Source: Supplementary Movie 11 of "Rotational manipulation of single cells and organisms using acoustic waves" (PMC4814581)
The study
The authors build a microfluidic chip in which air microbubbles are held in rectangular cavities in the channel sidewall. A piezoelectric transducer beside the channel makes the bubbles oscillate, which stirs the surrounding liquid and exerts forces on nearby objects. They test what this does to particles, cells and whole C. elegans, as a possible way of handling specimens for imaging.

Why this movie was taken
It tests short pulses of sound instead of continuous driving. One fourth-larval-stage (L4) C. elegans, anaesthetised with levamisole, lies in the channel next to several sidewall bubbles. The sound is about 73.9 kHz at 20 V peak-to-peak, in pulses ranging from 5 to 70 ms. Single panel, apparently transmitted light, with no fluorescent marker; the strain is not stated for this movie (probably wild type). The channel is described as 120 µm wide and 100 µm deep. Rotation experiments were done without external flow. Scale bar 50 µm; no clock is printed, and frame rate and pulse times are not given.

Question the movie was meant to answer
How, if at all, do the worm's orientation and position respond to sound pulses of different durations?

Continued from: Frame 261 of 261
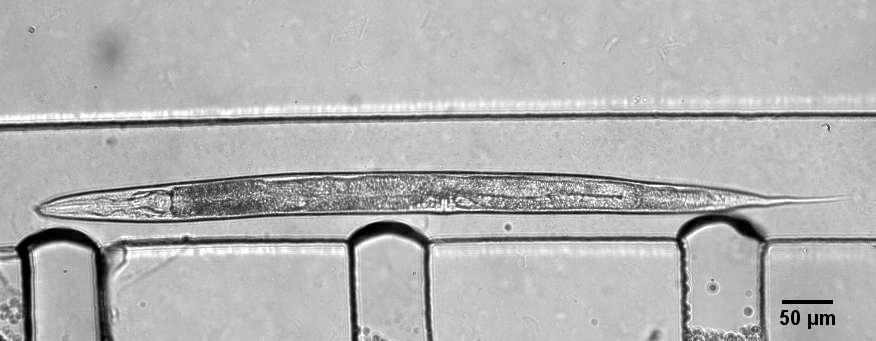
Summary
Levamisole holds the body-wall muscle of this L4 C. elegans contracted, so outside forces move a passive, pressurised tube. The tissue barely changes shape, but the whole animal rolls in one direction about its long axis, probably under torque from bubble-driven streaming. From frame 1 the anterior gonad arm passes behind the granular intestine and reappears on the opposite flank near frame 32, while the posterior arm crosses the other way. The starting face returns near frames 62, 122, 183 and 243, and the movie ends about four and a quarter turns on. The roll never pauses, and debris beside the head bubble circles about every five frames from start to end. Pale folds, probably the developing vulva, come to the body edge on alternate sides, and the head swings toward whichever side they face, as a fixed ventral bend would. Gut, gonad and pharynx keep their relations, so no lasting twist is visible. The animal slides back and forth along the channel once per turn, by up to about 18 µm, farthest headward when the vulva faces away from the bubbles, and ends within about 6 µm of its original place. No clock gives real times.

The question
The movie does not answer the question about pulse duration. Orientation responds strongly: the worm rolls repeatedly through all views (half-turn faces near frames 32, 93, 154 and 215). Position responds weakly, with small slides and head swings that follow the roll. But no rest or step appears in any frame, and each turn takes about 61 frames throughout, so the sound seems to be on continuously. A companion worm movie carries on-screen labels from 10 to 70 ms and does show the animal turning and stopping, with the turning lasting longer as the label rises. The paper's supplementary files also appear to be shifted by one against their captions, so this file is probably the continuous-rotation movie described as three bubbles at about 92 kHz and 60 ms per turn. If so, frames are about 1 ms apart; that is an inference. This movie has no sound-off control, so attributing the roll to sound relies on the design; the circling debris shows flow only.

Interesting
First, the paralysed body keeps a bend that turns with it, the head curving toward the probable vulval side (frames 48, 86, 261). Ventral muscle may contract more under levamisole, or the worm was fixed in mid-posture. I am fairly sure of the bend, unsure of the cause. Rolling many worms under levamisole and under a different paralytic would test it.

Second, four turns leave no visible lasting twist. Over three turns, head, gut and both gonad regions repeat their views within about three frames of one another, under 20 degrees, so cuticle and tissues are stiff against this torque or recover elastically. I am moderately sure, although small twists would be missed. Tracking seam cells or muscle markers along the body, including in cuticle collagen mutants, would measure it.

Third, a bright line parts the anterior intestine in both lateral views (frames 20, 45, 80, 106, 141, 167, 201, 228, 260) but not in the dorsal or ventral ones. It is probably the lumen, and seeing it from both sides suggests a flattened slit viewed edge-on. The known developmental twist of the anterior intestine (PMC4817974) might set the slit's angle. Confidence is moderate; an apical gut marker imaged at successive roll angles would test it.

